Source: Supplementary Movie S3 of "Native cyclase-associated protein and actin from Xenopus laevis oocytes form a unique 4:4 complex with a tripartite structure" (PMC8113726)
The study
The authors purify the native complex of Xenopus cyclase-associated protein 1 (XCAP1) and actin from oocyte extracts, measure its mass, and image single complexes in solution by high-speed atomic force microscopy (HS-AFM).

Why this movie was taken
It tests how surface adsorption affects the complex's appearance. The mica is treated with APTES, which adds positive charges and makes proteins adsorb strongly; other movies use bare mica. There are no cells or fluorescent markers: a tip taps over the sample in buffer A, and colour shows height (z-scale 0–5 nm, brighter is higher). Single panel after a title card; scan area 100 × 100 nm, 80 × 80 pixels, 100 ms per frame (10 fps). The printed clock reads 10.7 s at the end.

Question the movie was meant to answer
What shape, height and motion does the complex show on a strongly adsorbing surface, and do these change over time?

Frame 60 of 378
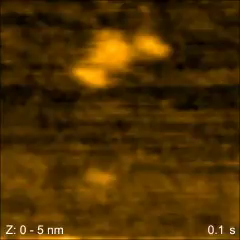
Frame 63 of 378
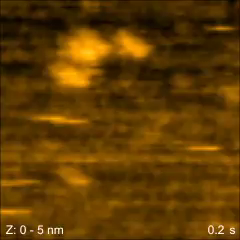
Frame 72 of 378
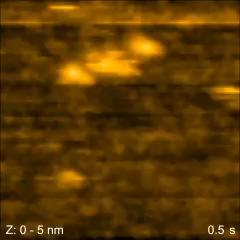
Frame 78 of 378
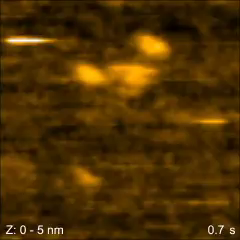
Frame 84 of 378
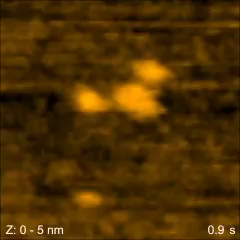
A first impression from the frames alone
The middle body stays mobile while both side lobes stay pinned on the strongly adsorbing surface. Seen: the side lobes keep a spacing of about 26–31 nm and mostly share the sample drift. The middle body hops several nm between scans, crosses the line between them (for example 0.5–0.7 s, 2.4–2.5 s, 4.6–4.8 s), and spreads and gathers again. APTES therefore does not immobilise the complex evenly; it appears to select which parts move. Known: CAP has N-terminal helical folded domains on a coiled coil and C-terminal CARP dimers, joined by flexible linkers. Inference: the ends, probably CARP dimers, hold APTES more firmly than the N-terminal core. If so, surface charge could be used to pin one functional half and watch the other. Domain identities are not shown here, and tip-assisted hops remain possible.

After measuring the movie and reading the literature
Middle of pinned protein complex still swings
In the one complex filmed on a sticky coated surface, the two ends stayed put while the middle swung by several nanometres, but one complex on an uncoated surface did much the same once its ends had settled, so the coating is not shown to choose which parts move.

The complex of cyclase-associated protein and actin appears as two arms and a middle body. The first reader proposed that on sticky APTES mica the arms are pinned while the middle moves, so that the surface selects which part is held.

The selection claim fails its only available control. In the one bare-mica complex I could track, once its arms were low and spread, the middle also wobbled: perpendicular SD 2.5 nm against 0.55 nm for a matched motionless synthetic complex. More APTES complexes, domain tags and a tapping-force series are needed and do not exist here.

The motion itself is real, in one complex of one. In 98 of 107 unique scans the arms stay 29.3 ± 1.3 nm apart and jitter about as little as an unrelated particle in the field; the middle moves about two to three times more. It moves mainly across the arm-arm line, usually about 4 nm to one side, and is on the other side in 8 scans, grouped in 4 visits. The visit at 0.7-0.9 s spans three scans and is plain by eye. Motionless controls give 0.6-1.0 nm of scatter against 3.5 nm observed, but one control had a tail of fit failures near 5 nm, so single small hops are not secure.

The swing appears to shrink, from SD 4.2 nm early to 1.0 nm late, while arm jitter does not. The half-to-half fall passes a circular-shift test, but the last 23-scan window is not exceptional: 9% of windows are as quiet. Bare mica shows no fall, and the paper's trace to 23 s still varies widely. Settling is therefore possible, not shown.

The simplest account is a flexibly linked core between two held ends. The cause is untested: tip force is not excluded, and part of the shift may be rearrangement of folded domains within the middle. That the ends are CARP dimers and the core the helical folded domains is the authors' hypothesis.

The source already says that APTES strongly immobilises and spreads the arms, proposes flexible linkers, and finds arm-middle distances similar on both surfaces. Figure 4G plots those distances with visible swings, though the text calls them constant. Figures 2, 3, 5 and 6 and the supplement do not describe the crossings. The group's later paper attributes image differences to the arms (passages only). What is left is a measured motion and its crossings in one molecule: a modest new case of known flexibility.

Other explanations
(1) APTES selectively pins the CARP ends and spares the core: about 10%. For: arms pinned here; the paper infers strong arm immobilisation. Against: bare mica gives the same wobble; n = 1; no tags.
(2) Tip-driven hops as a contributor: about 25%. For: continuous tapping; the authors blame tapping for actin loss. Against, weakly: hops do not correlate with streaks (rho -0.08, 0.02), but streaks are a poor proxy for force, so this is not excluded.
(3) Rearrangement of several folded domains in the middle shifts its centroid: about 35% as a contributor. For: fitted area of the middle varies more (CV 0.20 against 0.14 and 0.16) and it looks split in some scans. Against as sole cause: at 0.7-0.9 s the bright body as a whole is below the line.
(4) Noise or drift for the whole effect: below 5%. Controls give 0.6-1.0 nm against 3.5 nm, and an unrelated particle serves as drift reference. Individual small hops may still be fit failures.
(5) Progressive settling of the middle: about 25%. For: falling amplitude and the half-to-half test. Against: the last window is not exceptional (9%), bare mica shows no such fall (2.4 to 2.3 nm), and Figure 4G still varies from about 7 to 25 nm up to 23 s.

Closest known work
Nearest, PMC8113726 (the source, opened): reports immobilised, spread arms on APTES, flexible linkers, and arm-MGD distances similar on both surfaces. Left as new: the middle's motion measured against the arms and an unrelated particle, and its crossings of the arm line.
PMC12363965 (opened, passages only): same group; says adsorption on mica may promote partial disassembly and that images of the complex differ only in the lateral arms. No APTES or tracking of the middle in the passages read.
PMC6876575, PMC6888645 (not opened, search openings): CAP with cofilin; different question.
PMC8399889 (not opened): DNA origami immobilised on mica; general parallel only. Searches for selective immobilisation of protein domains found no direct match, which is a limited search of open papers.

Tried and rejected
First no-motion control invalid, real complex in the fit window; redone on empty background and again matched to early scans, late scans and bare mica. Streaks did not predict hops. Arm-only reference frame checked with an unrelated particle. Settling tested with circular shifts: half-to-half difference passes, last window does not. An APTES-specific reading was rejected by the bare-mica control. Bare-mica scans before 70 not fitted because lobes overlap; S1 and S4 not tracked.

